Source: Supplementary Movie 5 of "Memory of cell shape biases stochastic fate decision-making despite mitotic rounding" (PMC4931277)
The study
V2 progenitors in the developing zebrafish nervous system each divide once, giving two daughters, V2a and V2b, whose fates are set through Delta–Notch signalling. The authors combine live imaging, laser reshaping of cells, genetics and computer simulation to ask whether a progenitor's shape before division has any relation to its daughters' fates.

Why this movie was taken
To follow the Notch ligand DeltaC in a living V2 cell in the period before division. The embryo is TgBAC(vsx1:GFP), injected at the one-cell stage with a deltaC::mCherry BAC and Tol2 transposase mRNA; no drug or laser treatment is described for this movie. Green is GFP, marking the V2 cell; red is the DeltaC::mCherry fusion protein; overlap looks yellow. Single small panel, two-colour confocal imaging (Nikon A1R), 1 min between time points. The file has 125 frames but only about 30 distinct images, so many are repeats. No clock or scale bar is visible in the frames checked.

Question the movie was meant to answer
Where is DeltaC::mCherry in the V2 cell, and does its distribution change, or stay the same, over time as the cell's shape is followed?

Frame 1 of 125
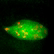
A V2 progenitor in the embryonic zebrafish nervous system is preparing for its single division, which will give one V2a and one V2b daughter. From other work, the daughters separate through Delta-Notch signalling: Delta on one sister activates Notch in the other, the high-Notch cell becomes V2b, and feedback amplifies a small initial difference. DeltaC is a transmembrane ligand made in the secretory pathway, delivered to the surface and internalised by endocytosis, a step that helps pull Notch into its active form. If the mother holds DeltaC unevenly, division could hand the sisters unequal starting amounts; this movie asks whether that unevenness exists and lasts.

The cell is still undivided and elongated, with vsx1-driven GFP filling a body that narrows to a point at one end and is broad and blunt at the other. DeltaC::mCherry sits in discrete puncta, probably mostly trafficking vesicles, though surface clusters cannot be excluded. It is already uneven: a strong cluster occupies the tapered tip and bright puncta lie in that half, while those toward the blunt end are numerous but dimmer. The tip may be an attachment or contact site, but unlabelled neighbours leave that open. One time point cannot show whether the bias is stable, nor which daughter would inherit it.

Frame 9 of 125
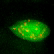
The progenitor is drawing in its tapered end while its DeltaC-carrying compartments keep moving, so the ligand bias seen at the start is only partly held. The point becomes shorter and blunter as the cell body fills out slightly, which could be early rounding before mitosis, though part of the tip may simply have left the focal plane. DeltaC::mCherry at the tip first spreads into a short row along the taper, then shrinks to one small spot set back from the end. Inward transport, probably after endocytosis, would fit, as would loss or dilution, since individual puncta cannot be matched between images. This weakens the idea of a fixed ligand store at an attachment site.

Many puncta now form arcs around the GFP-brighter oval, probably the still-intact nucleus, as expected for endosomes or Golgi crowded into the surrounding cytoplasm. The tapered half still holds many of them, but bright ones now also lie toward the blunt end, so the asymmetry looks weaker.

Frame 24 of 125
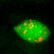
The progenitor keeps rounding up, becoming shorter and slightly wider as its tapered end blunts. Length falls by about 7% and width rises by about 7% over three minutes, which strengthens the case for pre-mitotic rounding, probably driven by cortical actomyosin tension and weakened adhesion. The tapered end seems to do all the moving, but the faintly GFP-filled tissue around the cell drifts toward the blunt side at the same time, so both ends may be drawing in.

DeltaC-carrying compartments regroup within these few minutes. The perinuclear arcs break up, and the tip keeps only faint puncta. One group gathers along a flank of the tapered half, while near the blunt end a loose ring becomes a row and then a compact patch beside the opposite flank, now the strongest single signal. Vesicle clustering under the cortex or ligand accumulation at the membrane would both fit. The brightest site has thus switched ends, yet the tapered half still holds about 60% of the visible DeltaC. The GFP-brighter oval is also less sharply bounded; nuclear envelope breakdown is possible but not established.

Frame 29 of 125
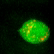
The progenitor has nearly finished rounding up for mitosis. Its tapered end has collapsed into a small nub with a faint thread beyond it, probably a retraction fibre marking where it was attached, while the blunt end has barely moved. This final retraction is fast: the cell loses about an eighth of its length in one minute, roughly as much as in the five minutes before. GFP is now more even, with no clear brighter oval, which strengthens the case for nuclear envelope breakdown without proving it.

DeltaC-carrying compartments now form two groups around a puncta-poor centre, perhaps space taken up by chromosomes or an assembling spindle. In the formerly tapered half, scattered clusters align into an oblique band; toward the blunt end, the bright patch persists and puncta string along the cortex. DeltaC therefore stays uneven as the cell loses its elongated shape, with more puncta in one half and the strongest patch in the other. Which daughter receives more depends on a division plane not yet visible.

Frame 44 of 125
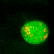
The progenitor completes its rounding while the DeltaC in its formerly tapered half condenses into one compact cluster. The remnant of the tapered end persists as a small, variable nub, then disappears, leaving a nearly circular outline. Retraction was therefore not quite over at the previous note.

Over three minutes, the oblique band of DeltaC::mCherry breaks into scattered puncta, which then gather just inside the formerly tapered side. At the opposite end, the bright patch lasts throughout but ends as a few separate spots along the cortex. A few puncta enter the middle, which then largely clears again. In other mitotic cells, endosomes often collect near spindle poles, so microtubule-based transport could produce this two-sided pattern, but no spindle is labelled.

The tapered-side half holds about two thirds of the visible DeltaC at both ends of this interval, so the ligand has become more concentrated there rather than moved in from the other half. The bias thus holds steady through constant vesicle rearrangement. A division across the old long axis would probably give that side's daughter more DeltaC, but no furrow is visible, and one optical plane may miss some ligand.

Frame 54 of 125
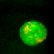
The progenitor stays round and undivided while its two main DeltaC groups shift together around it. Over two minutes, the group inside the formerly tapered side moves toward one flank while the bright patch opposite slides along the cortex toward the other flank. The line joining them tilts by at least 20 to 25 degrees in a consistent direction. Spindle rotation, common in dividing neural progenitors, could carry pole-associated vesicles this way. Turning of the whole cell or independent vesicle movement would also fit, as no spindle or chromosomes are labelled.

The tapered-side group first tightens around a bright core, then loosens, while faint puncta appear nearer the centre. The opposite patch remains compact and flattens against the cortex. The tapered half keeps about two thirds of the visible DeltaC, as before, so the groups change place and shape without much net exchange between the halves. The tilt makes division across the old long axis a weaker assumption, and no furrow has formed.

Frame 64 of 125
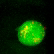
The progenitor stays round and undivided, and its DeltaC still leans toward the formerly tapered half as vesicles regroup. Over two minutes, the tapered-side group stretches into an arc parallel to the cortex, then condenses into oblique, forked strands. Opposite, the bright patch loosens, dims and ends partly set back from the cortex. The tapered half's share remains about two thirds, so the reshaping is mostly local. Vesicles moving along microtubules around a spindle pole would fit, but tubular endosomes or a changed focal plane could also produce these shapes.

The line between the groups tilts no further and shifts slightly back, so sustained spindle rotation now looks less likely than rocking or independent vesicle movement. A faint GFP-filled point reappears on the tapered side; the earlier nub may have left focus rather than vanished, although a new protrusion is possible. One DeltaC::mCherry spot now lies just outside the GFP-filled body, perhaps at the surface or taken up by a neighbour. Without elongation or a furrow, inheritance remains unresolved.

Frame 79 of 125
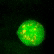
The progenitor disperses its two DeltaC groups into an incomplete ring, while staying round with no furrow. Over probably three new time points, the strands on the tapered side first become two clusters along that flank, then break into smaller clumps. The patch near the blunt end stays compact at first, then scatters, and puncta come to surround a central, GFP-brighter zone with few of them.

This weakens the idea that the two groups marked spindle poles. Vesicles excluded from a spindle seen obliquely or end-on could form such a ring, but so could endosomes and Golgi around an intact nucleus, so the earlier case for nuclear envelope breakdown is also less secure. A change of focal plane could contribute.

The ring lies off-centre, leaving the cytoplasm near the blunt end almost free of bright puncta. DeltaC's bias toward the formerly tapered side thus persists even though its clusters do not. The faint point there shrinks to a slight bump, favouring retraction over new protrusion.

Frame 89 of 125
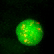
The progenitor opens its ring of DeltaC compartments and gathers most of them back into the formerly tapered half, still round and without a furrow. Over probably two new time points, the clumps on that side link into an irregular chain running from flank to flank, while the ring's blunt-side arm thins to a few faint puncta. Such a quick loss of the ring suggests a passing arrangement of vesicles, so it says little about whether a nucleus or spindle fills the GFP-brighter centre.

Toward the blunt end, weak puncta near one flank give way to two strong DeltaC::mCherry spots at the cell edge. The outermost overlaps little GFP, which would fit ligand at the surface or in a neighbour; vesicles entering the focal plane could also contribute. DeltaC's tapered-side bias thus survives another reshuffle, but is not exclusive.

The tapered-side point briefly returns, then disappears, so the previous note's simple retraction looks too neat; a thin attachment moving through focus or a short-lived protrusion fits better.

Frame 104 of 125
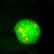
The progenitor loses its near-perfect roundness, stretching by about 10% along roughly its old long axis and then relaxing, while most visible DeltaC stays in the formerly tapered half. Over three minutes, its outline on that side sharpens into a blunt corner that remains as the stretch relaxes. The whole cell also shifts toward that side, but the surrounding tissue moves the same way, so this is probably drift rather than directed movement. Early anaphase elongation could begin with such a stretch, but the relaxation and lack of a furrow also fit cortical tension changes, pressure from neighbours or a change in focus.

DeltaC compartments on the tapered side straighten into a line across the cell, which tilts into an oblique band with a short arm toward the centre, then breaks into a cluster near the new corner, a looser trail and one bright spot. Toward the blunt end, the outermost edge spot is lost and a smaller group ends up just inside one flank. The clusters thus keep turning over while the tapered half holds about 70% or more of the visible DeltaC. If division follows this axis, the tapered-side daughter would probably inherit more.

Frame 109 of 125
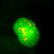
The progenitor now appears to be starting to divide: within one minute, it elongates by about a third relative to its width and a shallow notch forms on its formerly tapered side. The opposite side shows only a slight shoulder, so this may be an early, one-sided furrow driven by an actomyosin ring. The ring and chromosomes are unlabelled, and the notch has yet to deepen, but elongation together with indentation fits anaphase to early cytokinesis better than another cortical fluctuation.

The new long axis lies about 50 degrees from the old one, so division would be neither along nor across it. One prospective daughter would still lie more toward the formerly tapered side, but my expectation that it inherits most DeltaC is now less secure. DeltaC::mCherry condenses into an angular band beside the notch that crosses the likely division plane, with brighter clumps in one prospective daughter and a bright pair in the other. Roughly half of the visible DeltaC lies close to that plane, so both could receive ligand, and this optical plane cannot give their shares. A spot at the opposite edge overlaps little GFP, so surface DeltaC or a neighbour's is possible.

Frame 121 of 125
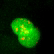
The progenitor is now cleaving: over two minutes its furrow becomes two-sided, confirming the cytokinesis that the single notch only suggested. The tapered-side notch deepens while the opposite shoulder flattens, then indents less strongly, as expected if an actomyosin ring draws in the cortex unevenly. A broad GFP-filled waist still joins two lobes of similar size, so abscission is far off. The plane is oblique, about 40 degrees from the old long axis. Both daughters therefore take part of the formerly tapered half, but one lies more toward that side and the other more toward the old blunt end.

The angular DeltaC band breaks up. The daughter nearer the tapered side holds a bright spot near the furrow, several cortical puncta and much of the central cluster, roughly 60 to 70% of the visible DeltaC; the other has one strong spot and few weaker ones. This partly supports my earlier expectation. Part of the cluster still straddles the waist, possibly vesicles on the central spindle: in dividing zebrafish forebrain progenitors, DeltaD endosomes converge on the central zone and then move to one side (PMC12663461). Inheritance thus looks uneven in this plane, but unsettled. Neither daughter's fate is visible.

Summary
DeltaC on one V2 daughter activates Notch in its sister, and in other work feedback amplifies small differences into V2a and V2b fates. Unequal inheritance could therefore bias the outcome. Here a single progenitor rounds up and begins to divide while moving DeltaC among changing compartments. Each distinct image lasts five movie frames and represents one minute, so the movie covers about 24 min.

From 0 to 6 min (frames 1–29), the progenitor shortens by about a quarter, withdrawing its tapered end most abruptly in the last minute, probably through cortical tension and loosened adhesion, and the DeltaC cluster at the tip disperses. GFP loses its central enrichment around 6 to 7 min, consistent with nuclear envelope breakdown. From about 6 to 21 min the cell stays nearly round; it drifts together with the surrounding tissue. Its DeltaC puncta form two groups, then strands, a partial ring and a chain, consistent with active vesicle traffic, although changing focus contributes. At 22 min (frame 109) the cell elongates and a notch appears. By 24 min (frame 121) a two-sided furrow separates two lobes, but cytoplasm still joins them. Abscission and fate are not seen.

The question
The movie answers this partly. DeltaC::mCherry lies mainly in internal puncta, probably vesicles, with some at the cell edge. Its distribution is persistently uneven, but individual clusters do not last. The formerly tapered half holds more than half of the visible DeltaC at every time point, roughly 55 to 77%: least at about 2 to 3 min, about two thirds through most of the rounded phase, and about 70% or more from 18 min. This includes times with a strong blunt-end patch (frames 24–29) or a near-ring (frame 79). Thus a bias along the old axis survives rounding. The furrow is oblique to that axis, and the lobe nearer the tapered side shows roughly 60 to 70% of the DeltaC with about half the area (frame 121). One cell, without full-depth quantification or fate readout, cannot establish inheritance or link shape to fate.

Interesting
1. The division axis lies about 40 to 55 degrees from the old long axis, so this progenitor does not simply divide along it in this view. The line between the two DeltaC groups had already tilted the same way at about 11 min (frame 54), perhaps with an unseen spindle. In the study's companion movie of another V2 cell, described as dividing along its long axis, the axis also turns by about 30 degrees. Spindle cues, whole-cell turning or tilt out of the plane could explain this. The angle is fairly clear, the cause is not. Test: image chromosomes, centrosomes and membrane in 3D, with and without laser reshaping.

2. DeltaC remains clustered across the waist during cleavage. It could ride the central spindle, as Sara endosomes carrying Notch and Delta do in fly sensory precursors (PMC5467175) and as DeltaD endosomes may in zebrafish forebrain progenitors (PMC12663461), or simply be caught there. Confidence is low. Test: label Sara, Rab5, Rab11 and microtubules, follow DeltaC through abscission to fate, and disrupt Sara.

3. DeltaC spots at the blunt-side edge overlap little GFP (frames 64, 89, 121). They could be surface ligand, or ligand in or taken up by a neighbour. Confidence is low, since movement between channel exposures could mimic this. Test: label membranes, restrict DeltaC to single cells, and stain surface ligand.

